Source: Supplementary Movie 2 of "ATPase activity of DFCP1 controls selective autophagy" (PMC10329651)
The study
The authors ask what DFCP1 does in human cells. DFCP1 is an endoplasmic reticulum protein long used to mark omegasomes, the sites where autophagosomes assemble. They remove endogenous DFCP1 and add back normal or mutated versions.

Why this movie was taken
It compares omegasomes in live U2OS DFCP1-knockout cells stably expressing mNeonGreen-DFCP1 and mCherry-p62 (p62 is an autophagy cargo adaptor). Three stacked panels, labelled top to bottom: WT (normal DFCP1), K193A and T189A (single amino-acid changes in its predicted nucleotide-binding domain). Cells are starved in EBSS medium. Green is presumably DFCP1 and magenta p62; the legend does not state the colours. Each panel is a small cropped field. One frame every 2 s; the printed clock (min:s) runs from 00:00 to about 10:52. Scale bar 1 µm. All panels are black in the last frame; the paper does not explain this.

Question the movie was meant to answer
How do the DFCP1 and p62 signals at an omegasome change in shape, size and brightness over time, and does this differ between the three DFCP1 versions?

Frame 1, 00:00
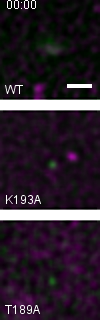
Starved cells build autophagosomes on the endoplasmic reticulum. In other work, nutrient loss activates ULK1 and then the lipid kinase VPS34, which makes PI3P on ER-associated membrane. DFCP1 binds that lipid through its FYVE domains and gathers into a spot, the omegasome, which often widens into a ring while a phagophore grows within or beside it, then shrinks as the autophagosome leaves. p62 clusters ubiquitinated cargo and binds LC3 on the growing membrane, so it reports cargo that may be captured.

With endogenous DFCP1 removed, each omegasome here depends on the version added back. K193A and T189A alter the predicted nucleotide-binding domain, so the comparison asks whether nucleotide binding or turnover is needed for omegasomes to grow, constrict or release.

At the start, the WT site is a faint, blurred patch where weak DFCP1 and p62 overlap, probably early assembly or slightly out of focus; a brighter p62 body lies about 1.5 µm away. K193A and T189A DFCP1 each already form a small compact punctum, so neither mutation abolishes recruitment. The K193A punctum has a separate p62 body almost 1 µm away, whereas T189A has only diffuse p62. No ring is resolved, and differences between versions cannot yet be judged.

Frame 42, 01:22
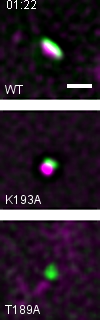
All three omegasomes gain DFCP1, so neither mutation prevents growth at these sites, presumably because PI3P and its FYVE-dependent binding still build up. The WT site changes most: its faint patch condenses within about 14 s into a spot containing both proteins, supporting early assembly. DFCP1 then forms a crescent along one side of p62, and by 01:22 the two lie side by side in a rod about 1 µm long. The rod replaces a rounder shape within seconds, so it is probably a curved sheet or ring turning edge-on as well as growing.

K193A DFCP1 brightens slowly with a faint p62 signal overlapping it from about 00:12, so this site associates with some p62 early. A separate, large and bright p62 body comes into view just over 1 µm away by 00:52, lies against the omegasome from about 01:10 and overlaps it by 01:22, where DFCP1 broadens into a cap. This body arrives preassembled, and chance contact remains possible. T189A DFCP1 swells to roughly 0.5 µm but gathers no p62 above its surroundings, so growth here does not require visible cargo.

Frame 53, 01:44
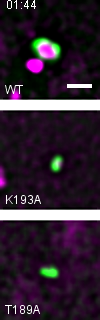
The WT omegasome now encloses its p62 cargo in a DFCP1 ring. Until about 01:32 most DFCP1 lies in a bright band along one flank of p62; by 01:36 a weaker DFCP1 arc completes the circle on the far side, leaving two bright lobes and a small lumen filled by p62. By 01:44 the complex is about 1.1 µm across. This fits a curved omegasome turning toward face-on, probably while expanding, though rotation and growth cannot be separated here. A second bright p62 body appears beside it between 01:40 and 01:44, without its own DFCP1, so capture is not shown.

The K193A contact was transient: the large p62 body is about 1.4 µm away by 01:26 and then leaves. A weaker p62 signal remains within the compact omegasome, so this mutant can still associate with p62 but has not opened a ring.

T189A DFCP1 lengthens from a round spot into a stable rod of about 0.7 µm, still without distinct p62, either an elongating domain or a small sheet seen edge-on.

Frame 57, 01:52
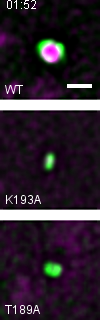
The WT omegasome keeps its p62 body inside an uneven DFCP1 ring. DFCP1 is brightest in two lobes on one side, weaker along the opposite rim and lowest over the centre, where p62 fills the lumen; this is a ring or the rim of a cup around cargo or a young phagophore rather than a patch on one flank. The complex stays near 1.1 µm while its p62 core rounds up, suggesting reorientation more than growth. The second p62 body is gone by 01:46. It never gained DFCP1 and probably moved out of focus, although rapid fusion with the core cannot be excluded.

T189A DFCP1 changes most: its rod splits into two touching lobes at 01:48, then broadens by 01:52 into a rounded body about 0.7 µm across with a faint central cleft. This favours a small sheet or ring tilting face-on over simple elongation, though two adjoining domains remain possible. It still lacks distinct p62.

The K193A omegasome only tilts and narrows slightly, retaining weak p62 without opening.

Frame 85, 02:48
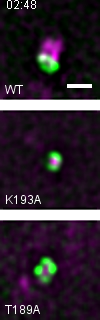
The WT omegasome, already face-on as a ring, gains a hollow p62 shell, and then its DFCP1 and p62 begin to separate. From about 01:58 to 02:20 p62 hollows inside the DFCP1 rim and the complex widens to about 1.2 µm, so the "core" in earlier notes was probably not a solid cargo body. p62 may instead coat a growing phagophore through LC3, or the surface of unlabelled cargo. A bright p62 body touches the ring at 02:28–02:30 but pulls away by 02:32; the ring then tilts and p62 shifts to one end. By 02:48 DFCP1 forms a smaller ring, about 0.9 µm, at the base of a dimmer, ragged p62 body. This fits a cup seen from the side with DFCP1 at its mouth, perhaps constricting; release is not shown.

Both mutants also open. K193A DFCP1 rounds into a small ring or shell, about 0.7 µm, around strengthening p62, while passing p62 bodies do not dock. T189A DFCP1 expands into a beaded ring near 1 µm with faint central p62. Neither mutation prevents ring formation.

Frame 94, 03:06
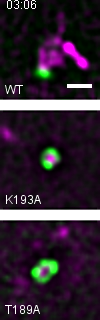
The WT omegasome appears to be constricting at the base of its p62-coated structure. Its DFCP1 ring, about 0.9 µm across at 02:48, turns edge-on into a bar of roughly 0.7 µm by 03:00, then becomes a compact spot near 0.5 µm by 03:04. Tilt alone should preserve the long axis, so some real narrowing is likely, although DFCP1 moving out of focus could contribute. p62 rounds into a hollow shell beside it at 02:54–02:56, supporting a coated phagophore or cargo surface with DFCP1 restricted to its neck. That shell then dims and turns ragged within seconds, probably through movement or defocus. DFCP1 still touches it at 03:06, so release is not shown. A mobile, bright p62 body arrives and abuts the shell as a two-lobed rod, without DFCP1.

K193A briefly narrows, then reopens around its p62, as expected from tilting. T189A keeps its roughly 1 µm ring around faint p62. Neither mutant constricts yet, but one site each, possibly at different stages, cannot establish a defect.

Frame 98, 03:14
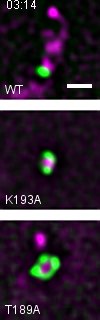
The WT omegasome has settled into a compact DFCP1 spot, about 0.5 µm across, that stays attached to one end of a hollow p62 structure. Its persistence strengthens the case for real constriction, since a ring merely tilting should have lengthened again. The p62 shell reappears and by 03:12 is an oval about 1.3 µm long, with brighter p62 where it meets DFCP1. This fits a p62-decorated phagophore or cargo surface tethered at a narrow neck. By 03:14 the outline breaks into patches, but a p62 stub still touches DFCP1; such rapid loss probably reflects movement out of focus, so release is not shown. Free p62 stays mobile around it: the two-lobed rod leaves the shell's flank, a fainter streak lies against the neck at 03:12 and is gone by 03:14, while another bright body seen on the shell at 03:08 is beyond its far tip by 03:10. None gains DFCP1.

K193A DFCP1 narrows to two lobes flanking its p62 while its long axis stays near 0.9 µm, favouring tilt over constriction. T189A keeps a beaded ring of about 1.1 µm, its lumen slightly clearer around central p62. A brighter p62 body approaches that ring but has not docked.

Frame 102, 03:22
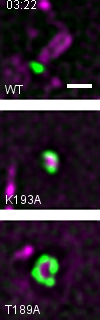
The WT omegasome still anchors its p62-coated structure by a narrow DFCP1 contact, and that structure now looks like an elongated sac. The patches of 03:14 rejoin into a continuous hollow outline by 03:20, about 1.5 µm long, supporting defocus rather than disassembly. By 03:22 the sac is slimmer, with a short, thin p62 stub leading toward DFCP1. It could be a phagophore tapering to its last contact with the ER, or a rotated, flattened sac. DFCP1 stays near 0.5 µm, so constriction persists, but the p62 join has dimmed and release cannot be called. A bright p62 body, probably the same one throughout, runs along the sac almost to DFCP1 at 03:18, then leaves within 4 s, so contact alone does not capture it.

K193A DFCP1 still flanks its p62, about 0.9 µm long, and ignores a passing p62 streak. T189A keeps a large beaded ring that rotates and opens its lumen around p62; the nearby p62 body comes closer without docking. Neither mutant narrows to a WT-like spot.

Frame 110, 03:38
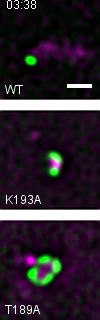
The WT omegasome acts as a tether for much of this interval. Its p62-coated sac swings around the DFCP1 spot, upright by 03:28–03:32 and tipped far over by 03:36, usually with its near end at or very close to DFCP1. Pivoting about one end supports a real physical link, probably a phagophore held to the ER by a narrow neck. However, at 03:34 p62 lies on both sides of DFCP1 for one frame, so the sac may bend over the spot or overlap a second p62 structure. The sac is clearly hollow and about 1.5 µm long at 03:28. By 03:36 p62 stretches beyond 2 µm and by 03:38 it is a dim, bent arc, again suggesting flexibility, overlap or partial defocus. DFCP1 becomes slightly rounder and smaller, under 0.5 µm, consistent with further constriction; release is still not shown.

K193A DFCP1 alternates between a shell and two lobes around p62, as tilting would produce, without sustained narrowing. T189A's ring becomes oval, about 1.3 µm long, with p62 inside. The nearby p62 body now touches its outer edge, but has not entered.

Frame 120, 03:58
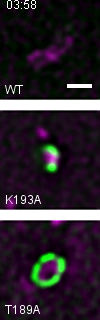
The WT omegasome loses its DFCP1 while the p62-coated structure remains, the first sign that this site is finishing. DFCP1 fades unevenly: it blurs at 03:44, partly recovers by 03:48, weakens again and is undetectable at 03:58. The recovery shows that focus contributes, but p62 is still visible about 2 µm long, so loss of DFCP1 from a maturing phagophore, or separation from the ER, is likely. At 03:54 p62 again lies on both sides of the last DFCP1 spot, so the end-on tether inferred earlier is less certain; the structure may have folded or overlapped it. Whether DFCP1 returns will test this.

K193A DFCP1 persists as two lobes around p62, about 1 µm long, as p62 bodies pass without docking. T189A's ring opens further, to about 1.4 µm long, with a thinner, more continuous rim; weak p62 fills or partly lines its lumen, perhaps on a phagophore. The p62 body touching it leaves by 03:44 uncaptured. Both mutants thus retain DFCP1 after WT loses it. All three sites were faint DFCP1 spots at the outset, so a later start alone is an unlikely reason, though one site each could differ by chance.

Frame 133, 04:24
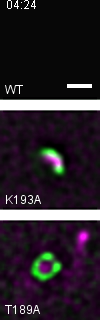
The T189A omegasome has begun to constrict. Its DFCP1 ring shrinks gradually from about 1.4 µm long to roughly 1.2 by 1.0 µm, and its lumen narrows too, while faint p62 remains inside. Because both axes end up smaller, real narrowing fits better than tilt, although a focal shift through a dome- or cup-shaped omegasome could contribute. This mutation therefore does not obviously block the start of closure, but completion and release remain untested. A bright p62 body approaches without making contact.

K193A DFCP1 changes from two lobes flanking p62 into a crescent about 1.2 µm long, with p62 stretched along its inner side. This suggests a curved sheet or ring turning edge-on, and p62 probably follows the membrane or cargo surface rather than forming a compact plug. The omegasome has not shortened into a WT-like spot.

The last WT view, at 04:00, shows only background, but its field has shifted so far that the image edge enters the panel, so the site may simply lie outside it. The WT recording ends by 04:02, so the blackness is not release, and whether its DFCP1 would have returned cannot be tested.

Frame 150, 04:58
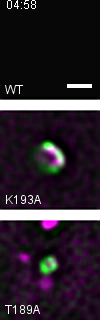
The T189A omegasome keeps constricting. Its DFCP1 ring shrinks steadily in both directions, from about 1.2 µm to roughly 0.75 µm across, and its lumen nearly closes. This sustained loss on both axes strengthens real narrowing over tilt, so T189A can constrict well beyond the start, though neither full closure nor release is shown. A small p62 body approaches by 04:30, abuts the rim by 04:46 and overlaps it at 04:52. It seems to slide round the rim at 04:54, and a similar but dimmer body lies clear of the ring on the adjoining side at 04:56–04:58, so it probably left uncaptured. p62 overlapping the DFCP1 on the side it touched is nevertheless stronger by 04:58, so transfer of some p62 cannot be excluded.

K193A DFCP1 opens from its crescent into an uneven ring about 1.2–1.3 µm across, with p62 lining the brighter side. This supports the earlier edge-on interpretation and p62 following a membrane or cargo surface. This omegasome remains large and has not constricted, but one site cannot establish a K193A defect.

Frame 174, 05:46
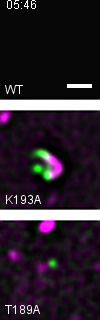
The T189A omegasome completes its constriction into a compact DFCP1 spot, losing its lumen by 05:14 and shrinking from about 0.75 to 0.35 µm by 05:38, close to the resolution limit. T189A can therefore reach a WT-like narrow stage, at least at this site. Its overlapping p62 fades as the spot shrinks, so a p62-coated membrane may have left or moved out of focus. Weak p62 lies beside it at 05:46, but release is not shown.

The K193A omegasome does not close; instead its two proteins separate along a C-shaped structure still about 1.2–1.3 µm across. DFCP1 initially runs outside p62, but by 05:22 p62 dominates the curved back and DFCP1 is concentrated at the arms. This fits a p62-coated cup seen from the side with DFCP1 at its open rim, through rotation, redistribution or both. By 05:38 one DFCP1 arm resolves into a tip and a separate spot, perhaps a rim fragment or another slice of the rim.

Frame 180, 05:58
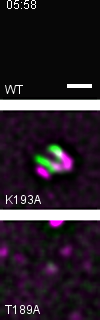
The T189A omegasome is losing its DFCP1 after constricting, the same order seen at the WT site. Its compact spot dims over about 10 s to a faint trace by 05:58, while the weak p62 that lay beside it comes to overlap it and stays visible. DFCP1 leaving as PI3P falls or the membrane separates from the ER would explain this, but both signals are near background, so defocus remains possible and release is not shown.

The K193A omegasome stays open and strongly labelled. Its detached DFCP1 spot reconnects with the adjacent arm by 05:54 and forms one continuous arm by 05:56, so it was probably part of the rim passing through focus rather than a fragment breaking away. p62 keeps to the curved back and DFCP1 to both arms as the structure lengthens to about 1.4 µm, supporting a p62-coated cup with DFCP1 at its mouth. A bright p62 body abuts one arm at 05:58, but capture is not shown.

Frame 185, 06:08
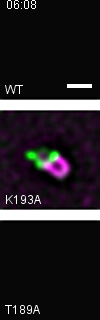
The K193A omegasome now separates into two joined compartments: a hollow p62 shell, about 1.1 by 0.8 µm, and a DFCP1 loop at its mouth. From 06:02 to 06:04 a thin DFCP1 strand bridges the two arms, dividing the p62-lined lumen from a second, DFCP1-bordered one. By 06:08 that border is a beaded loop around weak p62. This fits an obliquely viewed DFCP1 ring at the opening of a p62-coated phagophore or cargo surface, resembling WT near 02:48. DFCP1 still spans more than 1 µm, so the mouth has not constricted to a spot. The bright p62 body detaches by 06:00, moves around the arm and is gone by 06:06, uncaptured.

T189A DFCP1 falls below detection by about 06:02, while p62 at the site persists and sharpens by 06:06. That favours real DFCP1 loss over defocus, although a neighbouring p62 body that seems to move in could supply that signal. The T189A recording then ends, so its blackness is not release.

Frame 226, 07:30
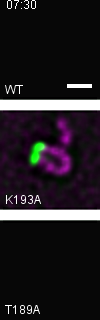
The K193A omegasome now looks like a DFCP1 rim across the mouth of a p62-coated sac, and that mouth may be starting to narrow. The DFCP1 loop of 06:08 loses its far side, and by 06:48 DFCP1 forms a bar with bright ends where the p62 walls meet it. This is what a ring at a phagophore mouth should look like as it turns edge-on. An outlying DFCP1 spot about 0.5 µm from the bar is dim at 06:48, bright at 06:54–06:56 and blurred again by 07:08, then merges with one end or leaves view by 07:16. Such swings within seconds fit the far side of the ring passing through focus better than a separate fragment.

The bright ends stay about 0.7–0.8 µm apart until 07:16, then are about 0.5 µm apart at 07:30, in a short, two-lobed rod on one side of the sac. Real constriction would explain this, but so would tilt or a shifted plane through the ring. Meanwhile the p62 lumen widens, suggesting sac growth or a fuller cross-section, and its p62 dims and turns patchy by 07:30. A p62 strand nears its outer wall, but docking is not shown.

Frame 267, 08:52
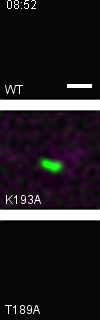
The K193A omegasome narrows haltingly at the mouth of its sac and keeps DFCP1 strongly concentrated there while p62 fades. The two DFCP1 lobes facing the sac, about 0.5 µm apart at 07:30, are about 0.65 µm apart again at 07:52, so part of the earlier narrowing was probably tilt. They then draw in to about 0.3–0.4 µm from 08:22 to 08:38, and the whole DFCP1 assembly shortens from about 1.05 to 0.9 µm. That persistence favours real constriction after about 08:00, so narrowing at this site is slow rather than blocked.

DFCP1 also bulges away from the sac at 07:44 and resolves by 07:58 into a third spot, perhaps the far side of a tilted rim or a separate ER-associated domain. By 08:52 all that remains is a rod about 0.7 µm long, not a single round spot.

The hollow p62 sac is clear at 07:44, faint beside DFCP1 at 08:12–08:24, and nearly undetectable by 08:52. Defocus, departure or p62 loss could explain this; a bright p62 body at 07:58 argues against bleaching alone. At the WT and T189A sites DFCP1 disappeared while p62 remained; here DFCP1 outlasts visible p62, possibly indicating delayed disassembly. Release is not shown.

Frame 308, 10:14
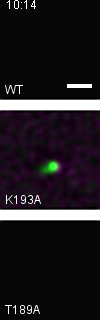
The K193A omegasome finally constricts to a compact, WT-like spot, so this mutation does not prevent narrowing; going from full size near 05:38 to a spot takes about 4 min here, against under 1 min at the WT site. The process is halting: its DFCP1 rod folds into a two-lobed body with a dimmer flank at 09:06, compacts by 09:20, reopens into a bent arc at 09:32, then rounds to about 0.5 µm by 09:46. DFCP1 stays near that size at 10:00 and 10:14, which favours constriction over tilt, although a dim tail persists on one side, perhaps a rim remnant or DFCP1 on adjoining ER.

Weak p62 overlaps the spot at several times, clearest at 09:32, and briefly protrudes beside it at 09:46. The apparent loss of p62 at 08:52 was therefore not complete, weakening the idea that DFCP1 simply outlasts it. No hollow sac returns; it may have left or lie out of focus. Other p62 bodies pass without docking. DFCP1 remains bright, so neither disassembly nor release is shown.

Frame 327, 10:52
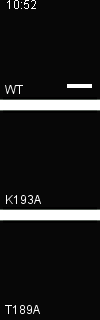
The K193A omegasome loses most of its visible DFCP1, but movement through focus explains part of it. Its spot spreads into a dimmer patch with one bright lobe at 10:16–10:22, sharpens again into a compact two-lobed rod at 10:24, and nearly vanishes 2 s later, too fast for bleaching or gradual dispersal. DFCP1 returns at 10:28–10:32 as a faint ring about 0.8 µm wide, becomes a brighter arc at 10:36, and from 10:38 falls to weak, patchy traces that remain until about 10:48. The ring could be a reopened rim or a defocused spot, making the lasting constriction inferred at 10:14 less certain. DFCP1 dispersing along the ER as PI3P falls could explain the final dimming, but so could the site leaving focus. Bright p62 bodies touch these traces at 10:36 and 10:46, without evidence of capture.

The K193A recording then ends, so its blackness is not release. Across the three sites, DFCP1 forms a ring, narrows and fades, last in K193A (undetectable in WT by 03:58 and T189A by about 06:02, still faint in K193A near 10:48). With one site each, this only suggests delayed turnover.

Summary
In starved cells, DFCP1 is known to bind PI3P on ER-associated membrane and mark omegasomes, while p62 links cargo to the growing phagophore. Here each site gathers DFCP1 from a faint spot, opens into a ring or cup, narrows and then loses most of its visible DFCP1.

The WT site assembles from a faint patch, forms a DFCP1 ring around p62 by 01:36, reaches about 1.2 µm by 02:20 and narrows to a spot beside a p62-coated sac by 03:04. Its DFCP1 is undetectable at 03:58 while p62 remains.

T189A DFCP1 grows without distinct p62 at first and opens to about 1.4 µm at 03:58. It shrinks on both axes to a spot by 05:38 and fades by about 06:02.

K193A DFCP1 carries faint p62 from early on, stays large around it and forms a rim at the mouth of a p62 sac by 06:08. It narrows haltingly, lastingly only after about 08:00, to a spot by 09:46. It is still compact at 10:24, then dims, with ring-like and patchy traces until about 10:48.

Blackness in each panel follows the end of its recording. Autophagosome release is never shown directly.

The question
The movie answers this partly. It clearly shows how the signals change: DFCP1 goes from spot to ring or cup to compact spot, then dims (T189A 03:58–06:02 is clearest), while p62 fills or lines the structure and can become a sac beside DFCP1 (WT 03:06, K193A 06:08). DFCP1 saturates the display for much of the time, so its brightness cannot be compared between versions.

The versions differ mainly in timing. All begin as faint spots, but DFCP1 is largest at about 02:16 in WT, 03:54 in T189A and 05:38 in K193A, and shrinking from there to a compact spot takes about 50 s, 75 s and 4 min. This suggests that the nucleotide-binding domain promotes timely constriction and turnover, rather than recruitment or ring formation. The companion LC3B movie, with one more site each, gives the same order. The same group reports that mutants defective in ATP binding or hydrolysis expand with similar kinetics but constrict late (PMC10761139); the slower expansion here may therefore be particular to these sites. One site per version and focus changes prevent a firm conclusion from this movie alone.

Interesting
First, DFCP1 and p62 separate within one structure: DFCP1 sits at one end or mouth, p62 over the sac (WT 03:06–03:28, K193A 06:08). DFCP1 may mark the phagophore's neck or ER contact. In the companion movie LC3B forms a similar hollow shell beside a DFCP1 spot, supporting a phagophore. I am confident of the separation, moderately so of the membrane identity, because p62 and LC3B were not imaged together. Volumetric imaging with p62, LC3 and ER markers, or correlative electron microscopy, would test it.

Second, bright p62 bodies repeatedly touch omegasomes and leave (K193A 01:22, WT 03:18, probably T189A 04:52), so contact alone does not seem to ensure capture. They might lack ubiquitin or a receptor needed for docking, or pass at another depth. I am moderately confident; 3D tracking with ubiquitin, FIP200 and LC3 markers would help.

Third, K193A narrowing seems to stall and reopen (07:30–07:52, 09:20–09:46), whereas T189A shrinks steadily. K193A abolishes ATP and GTP hydrolysis by the purified domain (PMC9881219); T189A may affect a different step or leave some activity, or K193A's reopening may be tilt. My confidence is low. Many sites imaged in 3D with a PI3P probe, plus side-by-side binding and hydrolysis assays of both mutants, would separate these.

